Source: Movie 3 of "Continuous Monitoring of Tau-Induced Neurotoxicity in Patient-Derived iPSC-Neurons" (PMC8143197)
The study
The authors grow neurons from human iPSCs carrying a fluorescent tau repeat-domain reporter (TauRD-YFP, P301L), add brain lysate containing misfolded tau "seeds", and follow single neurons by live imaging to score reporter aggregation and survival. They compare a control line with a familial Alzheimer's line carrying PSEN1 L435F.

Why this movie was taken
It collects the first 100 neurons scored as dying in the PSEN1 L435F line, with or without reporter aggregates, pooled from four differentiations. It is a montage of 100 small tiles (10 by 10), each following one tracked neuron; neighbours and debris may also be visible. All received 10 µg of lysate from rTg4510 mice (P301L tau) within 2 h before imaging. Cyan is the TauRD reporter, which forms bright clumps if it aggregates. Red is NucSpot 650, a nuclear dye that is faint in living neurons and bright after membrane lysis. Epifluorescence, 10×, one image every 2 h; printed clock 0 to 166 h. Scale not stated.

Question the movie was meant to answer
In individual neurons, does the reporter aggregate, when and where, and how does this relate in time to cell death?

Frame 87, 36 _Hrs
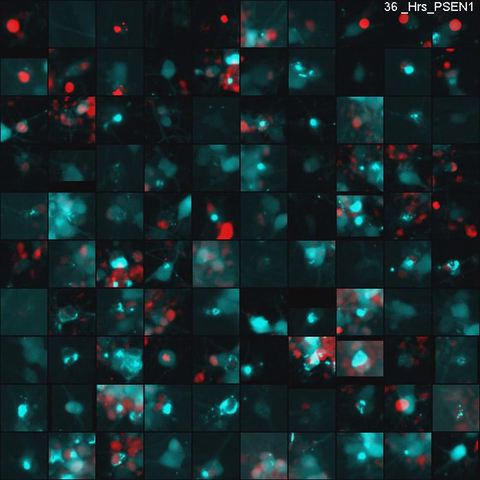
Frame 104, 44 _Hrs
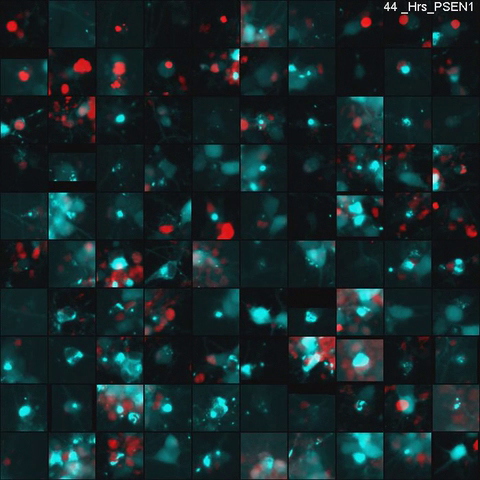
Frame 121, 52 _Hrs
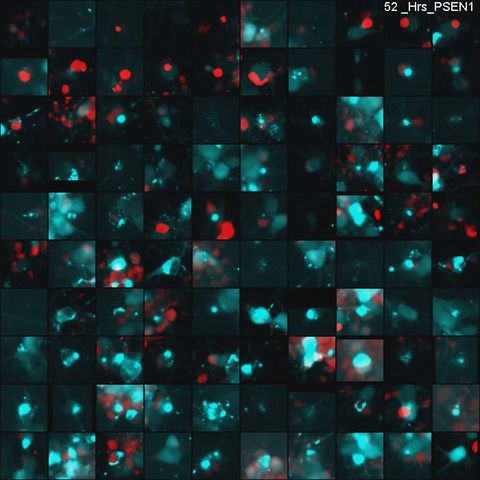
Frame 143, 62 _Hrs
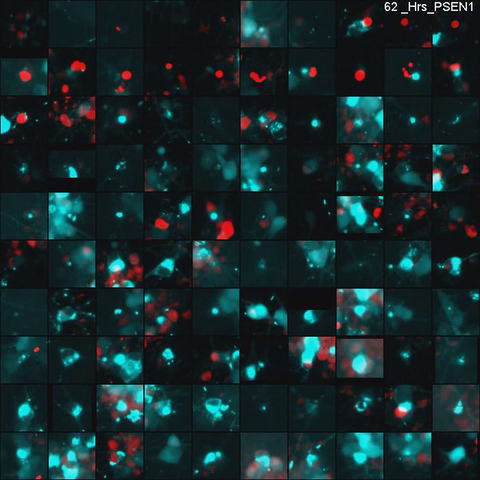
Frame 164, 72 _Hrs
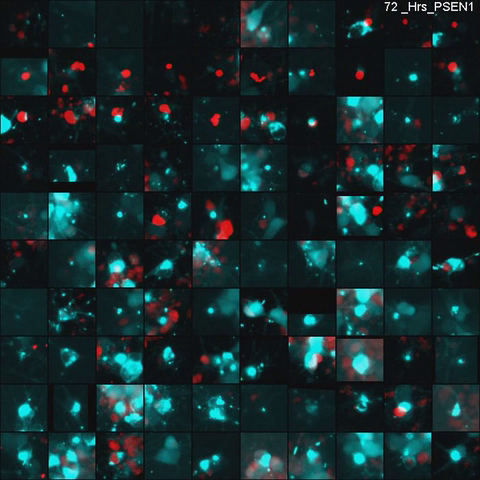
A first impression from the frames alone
A reporter-rich neighbour stays smooth to 166 h beside a converted and then lysed neuron. Seen: the tracked neuron gains a focus at about 26-28 h and compacts, and its nucleus stains at about 104-114 h. The broad neighbour beside it keeps smooth TauRD to the end with no resolvable focus. It therefore has reporter, presumably received the same lysate and lies beside exposed aggregate for roughly two days. Inference: reporter level and proximity do not by themselves ensure conversion; uptake, endosomal escape, proteostasis or cell type could make this cell resistant. It also weighs against efficient local spread here within this window.

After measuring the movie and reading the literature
Some neurons stay clump-free beside a clump-bearing neighbour
After tau seeds were added, one human neuron formed a tau clump and died while cells touching it kept a mostly smooth tau signal for a week, which is unremarkable because about a third of these neurons never form clumps in this assay and most comparable neighbours in the same movie did convert.

What is missing comes first. To say that this neighbour resists seeding, or that tau spreads poorly from cell to cell here, one needs conversion rates for contacting and isolated cells, seed uptake in the cell, its identity and a re-challenge. This montage, chosen for dying cells and tightly cropped, gives none of them.

What is seen is narrower. In row 7, column 5 of the PSEN1 movie a tracked neuron gains a focus at 22-26 h, becomes one ball by about 40 h, and its nucleus stains brightly by 108-114 h. The material touching it keeps a smooth reporter signal to 166 h, mean about 90, without nuclear staining. A lasting focus above 40 grey levels would be found about 92% of the time; one below 30 would mostly be missed. Against the first reading, brief spots cross the neighbour at 52, 126-128, 132 and 136 h, and it is at least two overlapping bodies cut by the tile edge. I infer passing neurite aggregates or debris, which the paper describes as trafficked; brief aggregation in the neighbour is not excluded.

It is not unique. Scored by eye and unblinded, 3 of 9 neighbours of aggregate-bearing PSEN1 cells were still smooth at 166 h and 6 had converted, with 4 more lost or unclear. In the control movie 4 of 8 stayed smooth. Movie 1 gave 0 of 1.

These numbers suit the published base rate. By 7 d, 64.3% of PSEN1 and 49.7% of control neurons carry soma aggregates, so, ignoring death, about 54% and 61% of cells smooth at 48 h should remain smooth. My counts sit slightly below that. They show no protection and do not support the claim against local spread; nor do they show spread, as n is small and all cells share the bath seed.

The paper already says that only a subset aggregates, that bulk uptake does not differ, that reporter level does not predict onset among aggregating cells, and that homeostasis may vary among adjacent neurons. PMC7614924 argues from a 20% seeded fraction that spread to neighbours is inefficient; PMC9108550 makes cytosolic entry rate limiting. What I did not find in print is a contact-dependent conversion rate in these neurons, which the raw fields could supply.

I commit to incomplete seeding penetrance, about 85% likely, as sufficient for this tile; mechanism is untested.

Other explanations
1. Small or hidden inclusions (10-15%): for, 10x epifluorescence, overlapping bodies, cropped view, spots under 30 grey levels mostly missed. Against, a lasting focus like the tracked cell's (score 50-110) would be seen.
2. Transient aggregation in the neighbour (about 10%, can overlap): for, brief spots at 52, 126-128, 132, 136 h and the paper's own 'Trans' class. Against, they move and vanish, as passing neurite aggregates or debris would; not separable here.
3. A truly resistant state: poor cytosolic entry, repair, proteostasis (10-15%): for, no bulk uptake difference between aggregate-bearing and aggregate-free control neurons, and the authors suggest variable homeostasis; entry is rate limiting elsewhere. Against, chance delay suffices, and neighbours were not smooth more often than the base rate.
4. Non-neuronal cell (about 5%): for, broad and blurred, no neurite seen. Against, the tracked cell looked alike before converting; the paper describes the cultures as lacking glia.
5. Never exposed to seed (under 5%): bath application argues against; not measured.
Rivals overlap, so the figures need not sum to 1.

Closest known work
PMC8143197 (source, opened): same cells and assay; reports the aggregate-free subset, the uptake and expression tests and the suggested explanation. Left over: conversion scored by contact with a dead aggregate-bearing cell.
PMC7614924 (opened, passages): tau seeding in HEK cells and mouse neurons; seeding in only 20% of the cell population is read as inefficient spread to neighbours. Same inference; differs in system, and follows no touching pair past lysis.
PMC9108550 (opened, passages): cytosolic entry is rate limiting for seeded tau aggregation. Matches the proposed escape step; passages seen are population assays.
Search openings only, not opened: PMC5818177 (galectin-8), PMC11707990 and PMC9004082 (VCP), PMC12436637 (LRP1/LRRK2), PMC10312804 (proteostasis screen): possible resistance mechanisms.
New after these: essentially a small by-eye count (7 of 17 neighbours smooth), too weak for a claim.

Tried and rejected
Automated smooth-body counts (PSEN1 87, 61, 22 and control 99, 69, 34 at 0, 48, 166 h) include halos, saturated clumps and blurred background; not used as rates. Row 10, column 4, cited in my first draft as a match, is withdrawn: its bodies stay smooth without a nearby focus until late. Row 5, column 3 is not counted because its smooth neighbour is clear only from 94 h. The edge-gradient defocus test mixes the two cells and is only rough. A contact-versus-isolated hazard test cannot be run: tiles are chosen for death and crop most neighbours.

